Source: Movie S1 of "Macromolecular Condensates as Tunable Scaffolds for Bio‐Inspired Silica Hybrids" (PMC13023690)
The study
A chemical system with no cells or organism. The authors make liquid droplets of a synthetic polyamine, polyallylamine (PAH, 50 kDa), by phase separation in water, add dissolved silicate so that silica forms in the droplets, and test how pH and concentration affect the particles.

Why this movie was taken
To follow droplets live during silicification, using the pH-sensitive fluorescent dye HPTS loaded into the PAH. It is live fluorescence microscopy in a single panel; green is HPTS fluorescence. HPTS generally emits more strongly as pH rises, but it also binds the polymer strongly, so brightness can reflect where polymer and dye are as well as pH. According to the main text the reaction is at pH 9. The exact concentrations for this recording, the moment of silicate addition, the frame interval and the scale are not given in the material available; no clock or scale bar is visible in the first and last frames.

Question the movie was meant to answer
Does the HPTS fluorescence of a droplet change in brightness or in spatial distribution during silicification, and if so, how?

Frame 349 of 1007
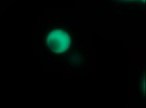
The droplets are a polyamine-rich liquid phase, in which chains of polyallylamine (PAH) have separated from the surrounding water. At around pH 9, the reported reaction condition, some of the amines should carry positive charge. They can attract negatively charged silicate and, as known from other polyamine systems, help it condense into silica. HPTS, with its negative sulfonate groups, is held by the same polymer, so its signal reports polymer and dye location as well as pH. The recording asks whether silicification changes that signal's strength or distribution.

Here PAH and HPTS are strongly concentrated in the droplet, which stands out against nearly dark surroundings. Its round outline fits a surface shaped by interfacial tension, though a droplet that had already gelled could keep that shape. The interior is not uniform: a rounded, off-centre region about half the droplet's width is much dimmer and reaches almost to one edge. This could be a water-rich vacuole, a silica-rich domain excluding dye, or a patch of lower pH; its rounded shape perhaps favours a vacuole. Its residual signal may come from dye above or below it. A faint neighbour is probably another droplet, out of focus. Without the time of silicate addition, one frame cannot show how far silicification has gone.

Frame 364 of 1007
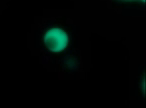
The droplet has moved a little without measurably changing its chemistry: its HPTS signal, diameter and round outline stay about the same, so these frames show no net shift in pH, dye loading or polymer content. It edges slightly one way and then drifts back past its starting point, while the faint neighbour also drifts but in a different direction, widening the gap between them. The bright material at the field's borders stays put, so the whole field is not shifting. Both droplets are therefore mobile, probably carried by Brownian motion and weak flow rather than stuck to the glass or bridged by silica.

The dim region travels with the droplet and keeps roughly its size, contrast and off-centre place, so it belongs to the droplet rather than to a fixed obstruction in the light path. It neither fuses with the outside nor fills with dye. A stable vacuole remains plausible, but a gelled or silica-rich domain would look equally steady.

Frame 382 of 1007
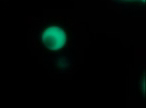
The droplet's chemistry still looks steady: its HPTS signal, width and round outline hold, giving no sign of a net change in pH, dye loading or polymer content. Either silicification is too slow to register over this interval, or its effects on the dye are too small or offset one another.

Movement is the main change. The large droplet shifts by about a tenth of its width, while the faint neighbour wavers, then swings farther sideways, ending almost beneath it in the field. This unequal motion supports Brownian motion plus weak flow, with the neighbour probably smaller or at another depth. They neither touch nor fuse, so these frames cannot test whether the droplets remain liquid.

The dim region keeps its size, contrast and side of the droplet. So small a displacement would probably bring little rotation, so this does not separate a vacuole held in viscous liquid from a domain fixed in a gel.

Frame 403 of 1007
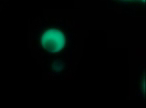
The large droplet turns as a body. Its dim domain swings about 20 degrees around the droplet's centre, from one lower flank toward the bottom, while keeping its size, contrast and distance from the centre. A shallow dim notch on the opposite side of the rim turns about 17 degrees in the same sense, so their angular separation hardly changes. Whole-droplet rotation, by Brownian motion or flow shear, explains this better than a vacuole sliding through polymer that stays put. The polymer holds its internal marks in place over this interval, as a gel or a viscous liquid would. The turn also argues against a fixed pH gradient set by the surroundings.

Both droplets also drift together toward the lower part of the field, consistent with a weak shared flow; the neighbour keeps an added sideways motion of its own. The neighbour's outline becomes clearer, probably as it nears the focal plane, yet it stays faint. Defocus alone may therefore not explain its weak HPTS signal; smaller size or less dye could contribute.

The large droplet's brightness and width hold to within about 1%, so silicification still has no visible effect on overall dye signal.

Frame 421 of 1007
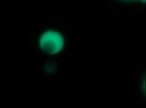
The large droplet's chemistry still shows no visible response: its HPTS signal, width and round outline hold, as do the dim domain's size and contrast. If silica is forming, it is not yet measurably shifting the dye, or its effects on pH and dye binding cancel.

The dim domain wobbles only slightly around the droplet's centre and ends near the same lower flank, so the earlier swing has not continued. A random rotational wobble explains this better than a steady turn, and neither a vacuole nor a silica-rich domain is excluded.

The large droplet creeps by roughly a tenth of its width, while the neighbour wanders about a third of that width, mostly in a late sideways jump. Such unequal motion again fits a smaller, freely diffusing droplet. The neighbour also turns fainter as its edge blurs, probably because it is leaving the focal plane; its dimming is therefore not good evidence of a pH drop or dye loss.

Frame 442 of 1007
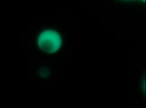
The large droplet still shows no visible response to silicification. Its HPTS signal, width and round outline hold, and the dim domain keeps its size and its place near the same lower flank, turning only a few degrees at most. Neither dye nor polymer is detectably refilling that domain, and the domain is not growing at the droplet's expense. A slow silica build-up that leaves pH and dye binding nearly unchanged remains possible.

The neighbour moves away in two stages, first sideways and then mostly away from the large droplet, covering about a third of that droplet's width. The large droplet creeps less than a tenth of its width, in the same sideways direction, which suggests a weak shared flow with Brownian motion added. The widening gap argues against a rigid silica bridge or strong attraction between them. The neighbour stays faint and soft-edged, so its signal remains a poor guide to pH.

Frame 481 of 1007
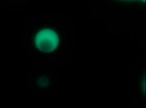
The large droplet's HPTS signal dims by about 2 to 3 percent, while its width, outline and the dim domain's size and relative contrast hold. Bright material at the field's border fades by a similar amount, so bleaching or weaker illumination explains this better than silica, and polymer and dye are not measurably redistributed.

The domain turns toward the bottom, swings partly back, then turns that way again, ending about 10 to 15 degrees from where it began. The dim notch opposite keeps step with it until it fades from view about a third of the way through, probably by tilting in depth, so rotation of the whole droplet remains the best explanation. Much earlier in the recording the domain lay in the droplet's upper half, so its present place near the bottom is no sign that gravity or a gradient holds it there.

The neighbour keeps receding, fastest near the end, by over a third of the large droplet's width, while the large droplet shifts about a tenth, largely in a late sideways step. Their separation further weakens the case for bridging. The neighbour blurs and dims, then sharpens slightly, probably by moving in depth rather than by a pH change.

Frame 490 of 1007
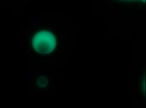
The large droplet still shows no net response to silicification: its HPTS signal, width and round outline hold. Its dim domain keeps its size and contrast and stays near the bottom, turning no more than its usual few-degree wobble.

The neighbour reveals more of its structure as its edge sharpens, probably because it approaches the focal plane. It is about half the large droplet's width, supporting the earlier guess that it is smaller, and has a faint rim around a dimmer centre. That pattern could mean a vacuole or silica-rich core poor in dye, or dye held near the surface, but residual defocus can also create a ring. It is therefore not evidence that silicification has just redistributed HPTS.

The large droplet drifts steadily sideways and toward the neighbour by about a seventh of its width, while the neighbour barely moves. Their gap narrows slightly, so the earlier recession was not a sustained separation; unequal weak flow and Brownian motion still fit.

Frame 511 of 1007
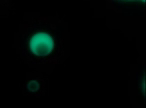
The large droplet still shows no net response to silicification: its HPTS signal, width and outline hold to within about 1%, as do the dim domain's size and contrast. The domain keeps turning slowly, by roughly 15 degrees, and now lies slightly past the bottom, on the side opposite the lower flank it long occupied. Slow rotation of the whole droplet is the likelier cause, because a rim notch turned with the domain earlier; that notch is no longer visible, so this step is not tested separately.

The neighbour steps away early, then drifts mainly sideways, covering about 0.4 of the large droplet's width. The large droplet moves about a seventh of its width in the same general direction, so a weak shared flow with unequal Brownian motion still fits.

As the neighbour's edge sharpens, its rim and darker centre become clearer, so defocus alone is now a weaker explanation. It probably has a dye-poor core, either a vacuole or a silica-rich domain, or dye held near its surface. The clearer view probably comes from focus, so it does not show that silicification has just created this pattern.

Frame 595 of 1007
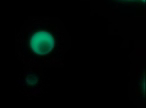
The large droplet reorients in a burst while its HPTS signal dims by about 5 percent, with no sudden step; its width and outline hold. Bright material at the field's border fades by 6 to 10 percent over the same interval, so bleaching or weaker illumination is a simpler cause than a chemical response to silicate. The dim domain stays near the bottom for most of the interval, then swings about 20 degrees farther onto the flank opposite its original one and settles there, so the rotation is uneven. A brighter strip of polymer now separates the domain more clearly from the droplet's edge, as if the droplet has also tilted in depth. The domain keeps its size, which suggests movement rather than silica-driven growth. Rotation of the whole droplet, as when its rim notch was visible, explains both changes most simply; a vacuole shifting inward is less likely but untested here.

The neighbour first recedes and shows its rim most sharply about a third of the way through, then returns, ending closer than it began by roughly an eighth of the large droplet's width. Its rim and dark centre then fade as its edge blurs, probably because it leaves focus, so its dimming does not show a pH drop or core refilling.

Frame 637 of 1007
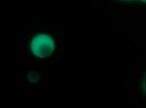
The large droplet shows no distinct chemical response: its HPTS signal slips by a further 1 to 3 percent, its width and outline hold, and its dim domain keeps its size. The domain wobbles only a few degrees on the flank it reached last time, so that burst of reorientation has stopped rather than begun a steady spin. It remains close to the droplet's edge without opening to the outside. In liquid DNA droplets, vacuoles that reach the interface pop and deflate (PMC10275875), so this persistence hints at viscous or gelled polymer, but a silica-rich domain would also persist.

The droplets come closer by nearly a quarter of the large one's width. The large droplet creeps steadily toward its neighbour, while the neighbour approaches, backs away, then approaches again. This halting path fits weak flow plus Brownian motion better than steady attraction. They do not touch, so fusion remains untested. The neighbour's rim stays blurred, leaving its dye pattern uncertain.

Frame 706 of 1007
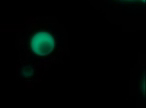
The large droplet's HPTS signal loses about 3 percent more, in the same gradual way as before and alongside fading at the field's border, which points to bleaching or illumination rather than a distinct response to silicate. Its width and outline hold. The dim domain rocks back and forth by up to about 15 degrees and ends on the same flank. Its border looks slightly softer, but its width does not grow, so a small tilt of the droplet in depth explains this better than silica growth.

The neighbour moves toward the large droplet early, then sideways, and later backs away, so the gap ends only slightly narrower. This weakens further any case for sustained attraction. In the last step both droplets move the same way, the neighbour farther, consistent with weak shared flow plus Brownian motion. The neighbour's faint signal is often stronger along one side, so its dye-poor core may be off-centre, like the large droplet's domain, though blur leaves this uncertain.

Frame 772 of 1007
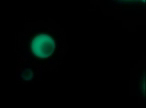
The large droplet reorients again while its HPTS signal falls by another 5 percent, gradually. Border material also fades, one patch by more than 5 percent and another hardly at all, so bleaching or illumination probably contributes and no chemical step can be singled out. The dim domain swings about 25 to 30 degrees up the same flank, partly early on and partly in a late burst, with a wobble between. It now lies roughly 30 degrees below the level of the droplet's centre. The domain's size holds, so the softer border noted last time was not the start of growth. Its rise away from the bottom fits whole-droplet rotation and is hard to reconcile with a domain held down by gravity or a gradient.

The neighbour jumps closer early, then retreats, leaving the gap almost unchanged; later both drift the same way, fitting weak shared flow. Its brighter crescent shifts from one lower side to the other, which modestly supports an off-centre, dye-poor core that also reorients, though its faint signal leaves this uncertain.

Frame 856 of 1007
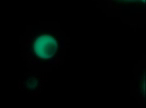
The large droplet's dim domain shifts outward in the image, while HPTS in the surrounding polymer dims only about 2 percent and the droplet's width and round outline hold. The domain wobbles only a few degrees on the same flank, but the strip of polymer between it and the edge becomes thinner and fainter, reversing the earlier inward shift. Tilting of the whole droplet in depth explains this most simply, since the domain turned with the droplet earlier; a vacuole sliding through viscous polymer is less likely but not excluded. The domain also looks slightly darker at its outer side, probably because less polymer lies above and below it near the rim, so this need not mean new silica or a local pH drop. It does not visibly open to the outside.

The neighbour recedes quickly early on, then nearly stops, widening the gap by about a quarter of the large droplet's width and again arguing against bridging or sustained attraction. Its rim sharpens briefly, then blurs and dims, probably through a change in depth rather than chemistry.

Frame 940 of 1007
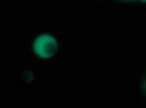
The large droplet's HPTS signal continues its gradual decline, by about 4 percent, while its width and outline hold; border material fades at a similar rate, so bleaching or illumination still accounts for it most simply. Its dim domain rocks by up to about 15 degrees, first toward level with the droplet's centre, then lower, then partly back. The domain stays at its outward position, with only a thin, faint strip of polymer beyond it, so last time's shift has neither reversed nor led to visible opening. A dye-poor domain this persistent still suggests viscous or gelled polymer, or silica that does not drain, without deciding between them.

The neighbour moves toward the large droplet in one quick early step, then mostly sideways with small reversals, leaving the gap narrower by about a sixth of the large droplet's width. Last time's recession was therefore temporary, and such bursts fit weak flow plus Brownian motion. Its rim and dark centre reappear early, then soften as it dims, probably through focus. The reappearance supports a dye-poor core, or dye near the surface, that persisted while blurred.

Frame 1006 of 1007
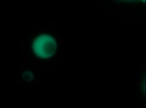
The large droplet ends about 4 percent dimmer than at the last step, with its width and outline unchanged. Its dim domain dips several degrees down the flank and swings back, keeping its size. The strip of polymer beyond it looks slightly clearer and the domain's outer side less dark, perhaps a small tilt back in depth; this favours geometry over new silica for the earlier darkening.

The neighbour drifts sideways by about a fifth of the large droplet's width, then returns, while the large droplet briefly moves away and back. The gap ends almost unchanged, as expected for weak flow plus Brownian motion. The neighbour's rim, clearer around most of its edge, again supports a dye-poor core or surface-held dye.

Since frame 349 the polymer's HPTS signal has fallen by a little over a quarter, gradually and without a step. The border material lost about a quarter to two fifths over the same span, so bleaching or illumination can explain much or all of it. The signal never brightens, and its distribution changes only as the domain turns and tilts. Silicification may have been finished, too slow or masked by bleaching; with the addition time unknown, these remain unresolved, as does vacuole versus silica.

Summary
PAH forms polymer-rich droplets that retain HPTS and, as known from other work, concentrate silicate. In PAH-silicate droplets at pH 9, silica polymerises into a solid network that prevents coalescence (PMC11656833). Here the large droplet keeps its width and round outline through the whole recording and is never seen to fuse. It carries one dye-poor domain about half its width, plus two small dim notches at its rim that fade from view by about frames 385 and 455.

In frames 1 to 349 the droplet drifts across the field, and a smaller neighbour enters from the border at about frame 200. The domain moves from the droplet's upper half to one lower flank and looks steadily darker against the polymer. Tilting of a fixed-size domain from the optical axis toward the side can produce that darkening without growth. From 349 to 1006 the domain turns a further 120 degrees or so, past the bottom (about 511) to the opposite flank. One rim notch turns with it from 349 to about 450, so the whole droplet rotates; a vacuole sliding through stationary polymer would not carry the notch. The neighbour, with a rim around a dim core when sharpest (511 to 541), wanders independently, as weak flow plus Brownian motion would allow.

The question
The movie answers this partly. HPTS gets dimmer, gradually, without brightening overall or a sudden step: the large droplet's integrated signal falls by about a fifth from frame 1 to 349 and by 30 percent from 349 to 1006, at nearly constant fractional rates of about 6 percent per 100 frames. Border material fades at 4 to 10 percent per 100 frames. Bleaching or falling illumination is therefore the simplest cause, though pH and dye loss are not separated. These are displayed intensities, not calibrated ones.

The distribution shows no front or new shell. One dye-poor domain turns and tilts, but from 349 onward its width stays constant at about 0.45 of the droplet's.

The supplement reports stronger HPTS emission after silicification, read there as a pH rise. This recording shows no such rise: it may have preceded frame 1, been masked by bleaching, or not occurred in this droplet. In simple media HPTS has a pKa of about 7.0 to 7.9 (PMC9032885), so near pH 9 it would be almost fully deprotonated and would report a further rise poorly; binding to PAH may shift this. With the addition time and a no-silicate control missing, the dimming cannot be assigned to silicification.

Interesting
First, the dye-poor domain persists without filling or opening. It could be a water-rich vacuole in viscous or gelled polymer, or a silica-rich region. I am confident it persists, but unsure of its identity. Labelled PAH, a silica-specific probe and confocal sections, with a no-silicate control, would help.

Second, the droplet rotates as a body, carrying its domain and rim notch together. The turn reverses by about 40 degrees between frames 193 and 289, then runs mostly one way, so random rotation with some weak shear fits. Confidence in whole-droplet rotation is high to about frame 450 and moderate later, when no rim notch is visible. A gel would rotate this way, but so would a viscous droplet. Tracer beads would measure flow, and photobleaching a spot would test fluidity.

Third, the smaller neighbour's rim and dim core suggest a central cavity, silica-rich core or surface-held dye, so internal structure may vary between droplets. My confidence is moderate to low because defocus can mimic rings. Confocal stacks of many droplets before and after silicate addition would test this.

